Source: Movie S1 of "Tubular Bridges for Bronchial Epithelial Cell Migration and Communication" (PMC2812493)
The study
The authors grow primary human bronchial epithelial cells (EPs) alone, with aortic endothelial cells (ECs) or with lung fibroblasts. They examine long, thin connections between groups of EPs, which they call EP bridges; the multi-cell groups are called EP islands. They study the structure, behaviour and regulation of the bridges.

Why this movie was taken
It is part of the basic time-lapse description of EP bridges in live EP/EC co-culture (seeded 2:1, mixed growth medium with 5% serum; no drug treatment is stated). Single panel, phase-contrast light microscopy, inverted microscope, 10x phase lens, digital colour camera. There is no fluorescent marker; the colours do not report any molecule. At 0 h two EP islands, one above the other, are joined by an EP bridge, the thin straight line between them. The paper does not say which of the other cells in view are EPs or ECs. The printed clock runs from 0 h to 7 h; the interval between frames is not stated. Scale bar 50 µm.

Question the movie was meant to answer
How do an EP bridge and the two islands it connects behave over several hours?

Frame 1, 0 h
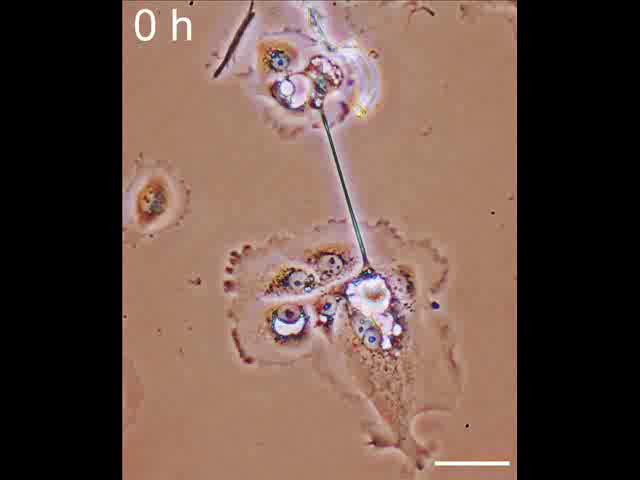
Two small groups of airway epithelial cells are physically coupled by an EP bridge of roughly 110 µm, several cell-body widths long. In culture, bronchial epithelial cells adhere to one another in islands, while the outer cells push thin, actin-driven lamellae over the dish. The lower island shows this organisation: several nuclei with distinct nucleoli sit close together, surrounded by a broad, flat skirt with a ruffled, scalloped edge, and a granular extension tapers away from the bridge. The upper island is smaller, with a similar thin margin.

The bridge is already complete, so how it formed is not visible. Its straightness suggests it is under tension, and it probably hangs above the substrate rather than spreading on it. In other epithelia, long suspended connections always contain actin in the cells studied, but their other contents vary: those of retinal pigment cells lacked microtubules [PMC3310865], whereas most of those between bladder epithelial cells held actin, intermediate filaments and microtubules together [PMC9806176]. Any of these could bear load, but phase contrast cannot show them here. Each end meets a thick, phase-bright cluster at the inner part of its island, not the outer lamella; the bright bodies may be rounded cells or large vacuoles.

The recording tests whether this link is a static tether, or whether it stretches, shortens, breaks or carries cell material as the islands move.

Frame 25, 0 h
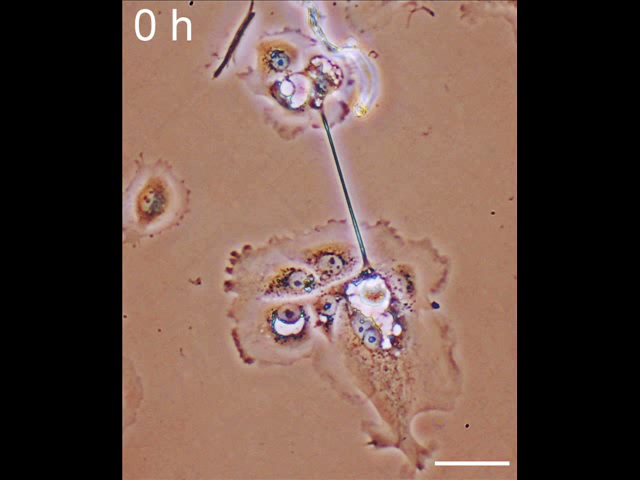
The bridge and both islands do not visibly change here. The clock still reads 0 h and even the ruffled margins and cytoplasmic granules keep their places, so this is probably a held opening image. The sharper detail is only image quality, and the stillness is not evidence that the bridge is stable.

The clearer view does refine the starting anatomy. At the lower island the bridge widens into a small cone where it joins the thick cell cluster, the shape expected where a taut cable pulls on a deformable cell surface. A bright seam between neighbouring cells also runs toward this foot, so pull on the bridge could be shared across cell-cell contacts rather than borne by one cell; that is a guess, since junctions and actin are unlabelled. In the cell at the island's far side, the bright crescent cupping the nucleus looks more like a large vacuole than a separate rounded cell.

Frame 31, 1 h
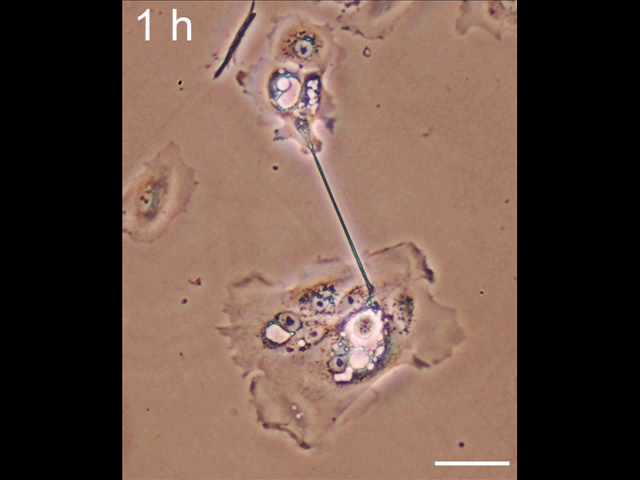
The bridge stays continuous and straight through an hour of vigorous remodelling in both islands, so it behaves as a tether with movable anchors. The lower island's thick cluster shifts roughly 20 µm away from its partner, and the bridge tilts with it. The thin span changes little, at about 105 µm, because the upper island now feeds into it through a drawn-out cone of granular cytoplasm that takes up the extra distance. That island has narrowed and its cells line up roughly along the bridge axis, as expected if tension deforms the softer cell body. Active migration could also produce this shape.

The lower island withdraws its tapering extension and spreads a new lamella on its other flank, probably through actomyosin retraction coupled to fresh actin assembly. Its nuclei crowd together and the bright seam largely disappears, which weakens my idea that the seam was a lasting load path. The nucleus-cupping body changes shape but stays with its nucleus, supporting a vacuole.

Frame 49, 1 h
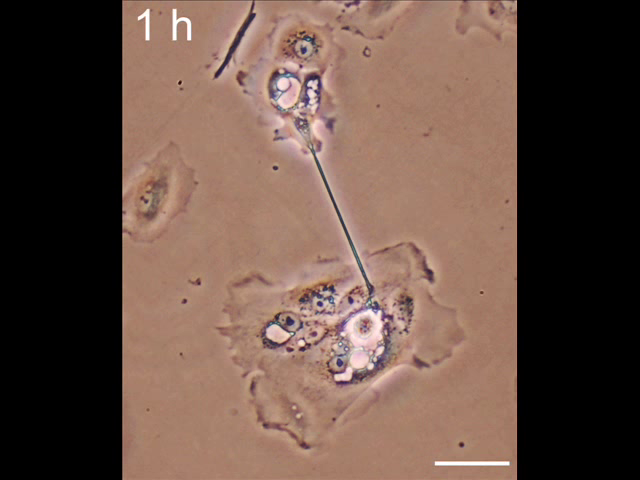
The bridge, both islands and even the thin lamellar edges are unchanged, and the clock still reads 1 h, so this is probably the same image held on screen. Living lamellae usually ruffle within minutes, so the stillness does not mean that the cells have paused or that tension has balanced. If the movie holds one image per hour, the remodelling since 0 h is known only as a net change: the bridge could have lengthened and recoiled in between unseen.

The held view does show the two anchors differing. The upper island feeds the bridge through a long granular cone, whereas at the lower island the bridge ends in a compact, dark foot against the thick, vacuole-rich cluster. One possibility is that the upper cell body yields more easily to pull; another is that it is actively supplying cytoplasm to the bridge. A single time point cannot separate these.

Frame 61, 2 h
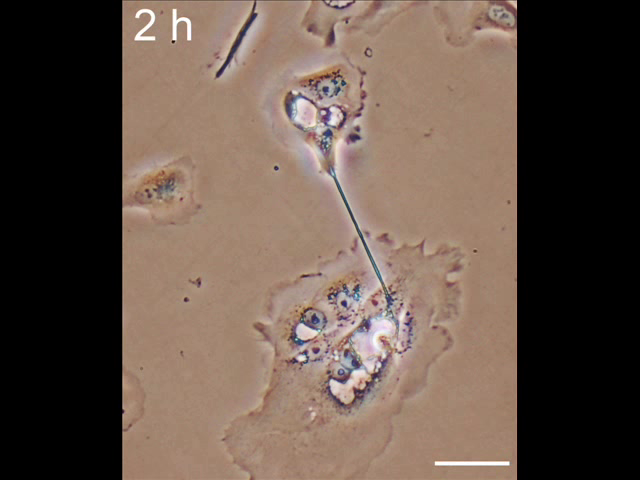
The smaller upper island is now being drawn, or is crawling, toward its partner. Its rear nucleus advances about 30 µm and its rear margin retracts, while the end feeding the bridge moves only about 20 µm, so the island compacts along its path. The bridge stays straight and shortens by about a tenth, from roughly 105 to 95 µm, so its slack must have been taken up by recoil or by absorption into a cell body. Contractile pull through the bridge would explain this, but active migration remains possible.

The lower island shifts sideways, carrying its anchor along, and spreads a broad lamella away from the bridge, which probably gives it firmer footing. Another lamella advances beneath the bridge without bending it, supporting suspension above the dish. A bright seam is again visible between the lower cells, so I dismissed a lasting load path too readily. Vacuoles reshape in both islands; some may have fused.

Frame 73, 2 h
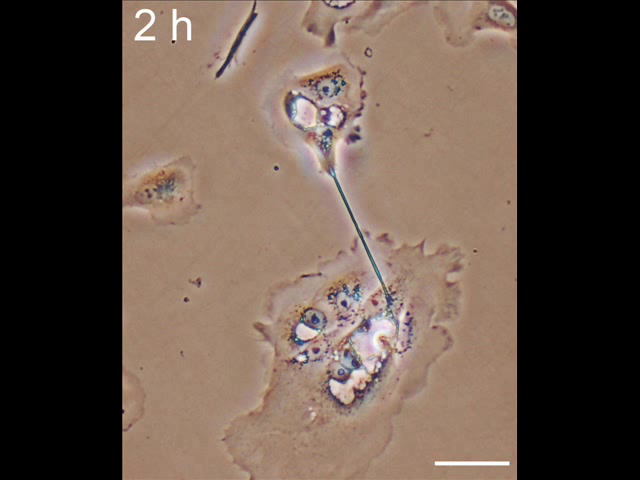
The bridge, both islands and their thin margins do not change here, and the clock still reads 2 h. This is probably the same image held on screen, so it says nothing about whether the upper island's approach has paused.

The bridge appears about 2 µm wide along most of its length, close to the resolution limit but thicker than most tunnelling nanotubes, which are reported at 50-800 nm [PMC9806176]. Toward the lower island it broadens slightly and shows a paler core between two dark edges, while its middle looks like a single dark line. The same paler stretch lay near the lower end at 0 and 1 h, so it is a lasting feature of this end rather than a passing wave of cytoplasm. The lower anchor may extend into the bridge, or the bridge may consist of two closely apposed strands; a cylinder lying at a different height could also look like this in phase contrast. The bridge has no clear discrete swelling along its length, so there is no sign of a large cargo in transit at this time point. Its lower end meets granular cytoplasm beside the large vacuoles, well behind the advancing lamella, so the anchor remains on the cell body.

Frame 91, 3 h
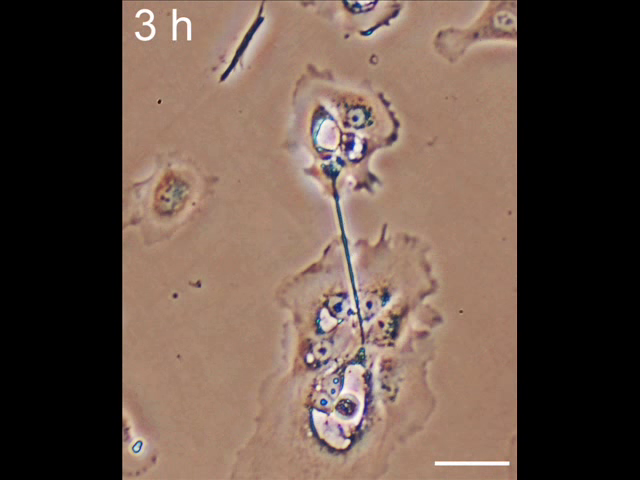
The bridge lengthens this hour, from roughly 95 to 105-115 µm, so its earlier shortening was not steady contraction. The upper island still advances, its rear nucleus by about 25 µm, but the lower anchoring cell retreats by about 35 µm. The stretched upper cone becomes a compact, granular knot. The distance from this granular body to the lower anchor grows by only about 10 µm, so part of the added thin length probably came from the tapered cone narrowing into bridge. The upper island also spreads new lamellae, suggesting active crawling.

The lower anchor withdraws behind its neighbours, whose nuclei hardly move along the bridge axis. The bridge has swung sideways with its anchor and now crosses these cells, with a nucleus on each side of it, strong support for suspension above them. The bridge fades and bends slightly just before the anchor's granular cone, which could mean local thinning or a change in height; the nearly straight span argues against complete release.

The anchor cell's vacuoles now look more continuous, probably after fusion. A round, granular body about 15 µm across lies in or over them, possibly engulfed material or a rounded cell.

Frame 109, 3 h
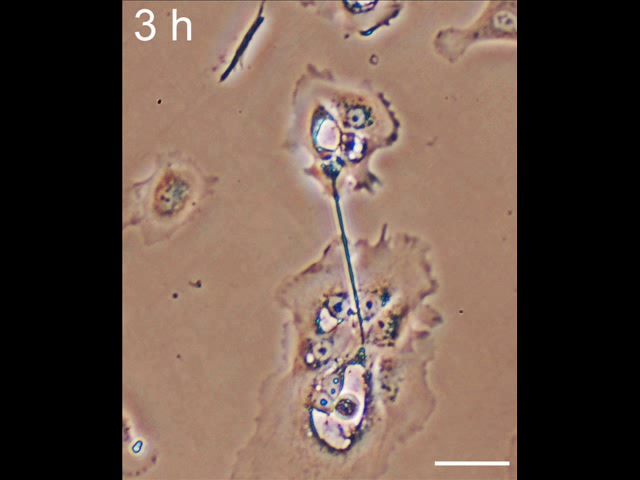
The bridge, both islands and their thin margins do not change here and the clock still reads 3 h. This is probably the same image held on screen, so it cannot tell us whether the bridge has stopped lengthening.

The held view does show that the bridge is not uniform. It is thicker and darker over the half nearer the upper island, with slight thickenings just below the granular knot and near where it crosses the lower island's leading margin, then thins toward the lower anchor. At 2 h the broader part lay toward the lower island and no swelling was evident. Cytoplasm or membrane from the upper cone may therefore have entered the bridge as it lengthened, which would fit the cone's collapse into a knot. Uneven stretching, or optical overlap with the lamella edge, could also produce this profile, and a single time point shows neither movement nor direction of cargo.

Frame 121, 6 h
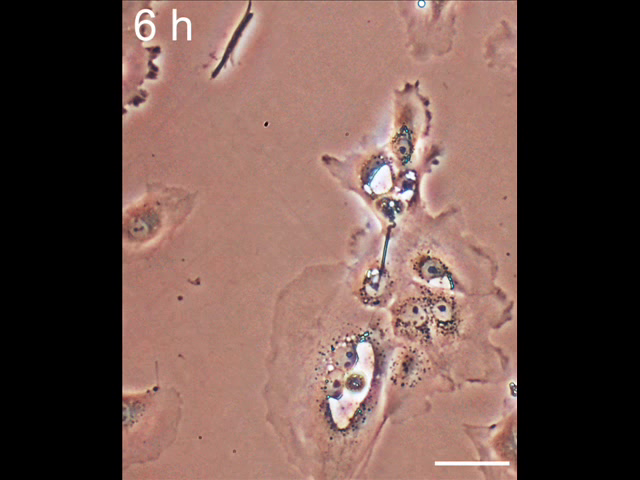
The bridge has shortened about threefold, from roughly 110 to 35 µm, while the islands have come together. The upper cells moved about 45-50 µm diagonally, partly toward the lower island and partly sideways. Lower-island lamellae now reach them, so the bridge no longer spans bare dish and the two islands are probably in contact.

The lower island has rearranged even more. If its vacuoles identify the cells correctly, the cell with the nucleus-cupping vacuole travelled about 70 µm, from one side of the bridge line to the other. A small vacuolated neighbour moved about 55 µm toward the upper island, while the giant-vacuole cell shifted only about 15 µm. Such different paths point to active crawling and exchange of neighbours within the island.

Approach alone does not explain the shortening: the knot and the former lower anchor came only about 35-40 µm closer. The lower end now meets the small vacuolated neighbour instead of the giant-vacuole cell, whose granular tip carries no visible bridge. The bridge may have released there and been caught or retained by the neighbour, so I probably gave too little weight to release at 3 h. Its upper end is kinked beneath a larger, rounder knot, consistent with local slack and with absorption of bridge material, though neither is proven. The unseen hours between 3 and 6 h hide the order of these events.

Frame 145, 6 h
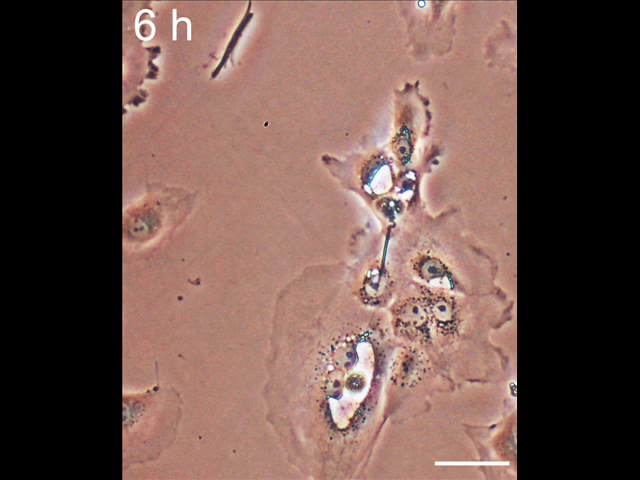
The bridge, both islands and their thin lamellae do not change here, and the clock still reads 6 h. This is probably the same image held on screen, so it cannot show whether the bridge has stopped shortening or its upper kink is relaxing.

The held view shows the short bridge as a fairly even rod with a paler core, lacking the uneven profile seen at 3 h. Its middle is still only about 2 µm wide, the same as earlier, so the threefold shortening has not visibly thickened it. The lost length has therefore probably not been packed into the remaining rod; it may have entered the knot or a lower cell, or been given up when the lower attachment changed. A small change in width would lie below the resolution of phase contrast. The rod is straight below the kink, so any slack seems confined to its upper end.

Two nuclei lie against the giant vacuole with no clear boundary between them. That cell may be binucleate, or two closely apposed cells may border the vacuole; without a membrane marker, I should not have treated it so firmly as one cell.

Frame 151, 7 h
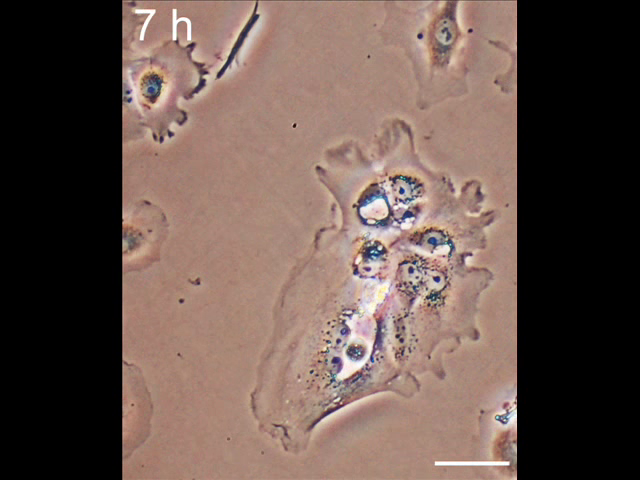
The two islands have become one continuous cluster, and the EP bridge is no longer visible. Lamellae now surround both groups without a gap. The upper nuclei moved about 20-25 µm toward their partner while most lower nuclei moved about 10-25 µm the other way, so this approach was mutual. The upper island's narrow rear became a broad, ruffled lamella, and the lower island's long tail withdrew behind a smooth, concave edge, as actomyosin contraction would produce.

A dark, granular body now sits against the small vacuolated anchor cell and apart from the upper cluster. It is probably the former knot, pulled across as the last 35 µm of bridge was absorbed. Breakage and recoil remain possible, but no free strand is seen. The islands have coalesced; membrane fusion between cells is not shown.

The giant vacuole is shorter, beside new bright, irregular material, and may have compacted or partly emptied. Overall, the bridge tolerated lengthening, then disappeared as the islands merged. Whether its tension drove that union or crawling did remains unresolved.

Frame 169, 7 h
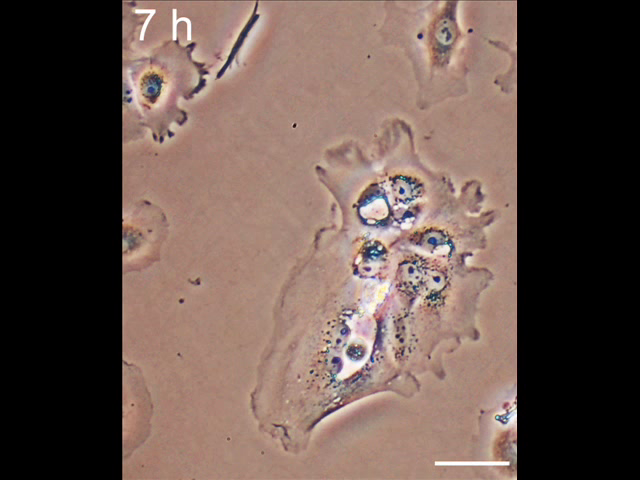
The merged cluster does not visibly change here: its ruffles, granules and vacuoles keep their places and the clock still reads 7 h. This is probably the same image held on screen, so it cannot show whether the union is stable or whether the cells will separate and draw out another bridge.

The held view shows that the outer margin still has notches on both flanks near the level where the islands met, with a folded edge at one of them. The lamellae may therefore abut or overlap rather than form a fully smoothed common border, and phase contrast cannot show whether junctions have formed.

The dark granular body still looks most like the former knot: it has the same dense granules and small bright vacuole, and the knot's earlier place at the inner face of the upper cells is empty. The paler region it now touches, with a nucleolus-like spot and a bright vacuole, is probably the small anchor cell. The knot may have joined that cell or simply lie against it, since no boundary is resolved. How the last of the bridge was lost remains unknown; an hour between images is long enough for a short strand to be absorbed or to recoil unseen.

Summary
Bronchial epithelial cells hold together in islands while their outer lamellae crawl over the dish. Here a suspended EP bridge, about 2 µm wide, coupled the thick, inner cell bodies of two islands, leaving their lamellae free to remodel. From 0 to 1 h the bridge stayed straight at about 105-110 µm while both islands changed shape. It shortened to about 95 µm by 2 h, then lengthened to about 110 µm by 3 h as the lower anchor cell retreated and the upper cone collapsed into a knot; it then passed over neighbouring cell bodies. By 6 h the cells of the lower island had rearranged, the islands were probably touching, and the bridge was about 35 µm long, no thicker than before, and ended on a different lower cell. By 7 h the islands formed one cluster and no bridge was visible.

Straightness suggests tension, probably carried by the cytoskeleton, and actin-driven crawling probably contributed to the approach. Neither force nor cytoskeleton was measured. Each time point is one held image, so the record consists of six stills, and 3-6 h is unseen here.

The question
The bridge behaves as a durable, adjustable tether: a bridge is present at every time point to 6 h, tilts with its anchors, lengthens and shortens, and disappears as its islands coalesce. The movie answers the descriptive question clearly for this pair. The 0 and 1 h frames show persistence during remodelling, 3 h shows lengthening, 6 h shows shortening with a changed lower attachment, and 7 h shows merger.

The movie only partly explains these events. It cannot separate bridge contraction from crawling, or show whether the last segment was absorbed, broke or became hidden among thick cell bodies. In another movie from the same study, a bridge that let go drew back as a straight thread with a swollen free end; at least 150 µm of it vanished between images an hour apart. No such free end appears here, but hourly images could miss one, and that also applies to the change of anchor between 3 and 6 h. One pair cannot show that bridges usually bring islands together, and the bridge's formation was not recorded.

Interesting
1. A round body lies within or over the lower cell's giant vacuole, clearest at 3, 6 and 7 h, when it is about 15 µm across and beside the cell's nuclei. A similar outline is present at 0 and 1 h, but at 2 h only a curved edge is resolved, so it may not be the same body throughout. It could be an engulfed cell or debris; in entosis, one living cell lies inside another in a large vacuole and pushes the host nucleus into a crescent [PMC10907354]. I am moderately confident that it is enclosed, but unsure what it is. Confocal imaging with membrane, nuclear, lysosomal and viability markers would test this.

2. The upper granular cone becomes a knot by 3 h and a larger, rounder body by 6 h; at 7 h a similar body sits against the small lower anchor cell and the knot's old place is empty. Bridge material may accumulate at its ends, or a small cell may be moving between islands; companion movies from the same study do show cells travelling along EP bridges. Confidence is moderate that the knot changed islands and low on what it is. Frequent imaging of islands carrying different membrane and nuclear labels would distinguish these.

3. The upper island's rear nucleus ends roughly 120 µm from its start, mostly along the original bridge axis, whereas a nearby unbridged cell ends about 30 µm from its start. Bridge tension may guide migration. The comparison is weak: other cells with no visible bridge enter the field within the same hours, lower-island cells also crawl tens of micrometres, and the cell types are unknown. Laser-cutting bridges and tracking recoil and island paths against uncut pairs would test this.

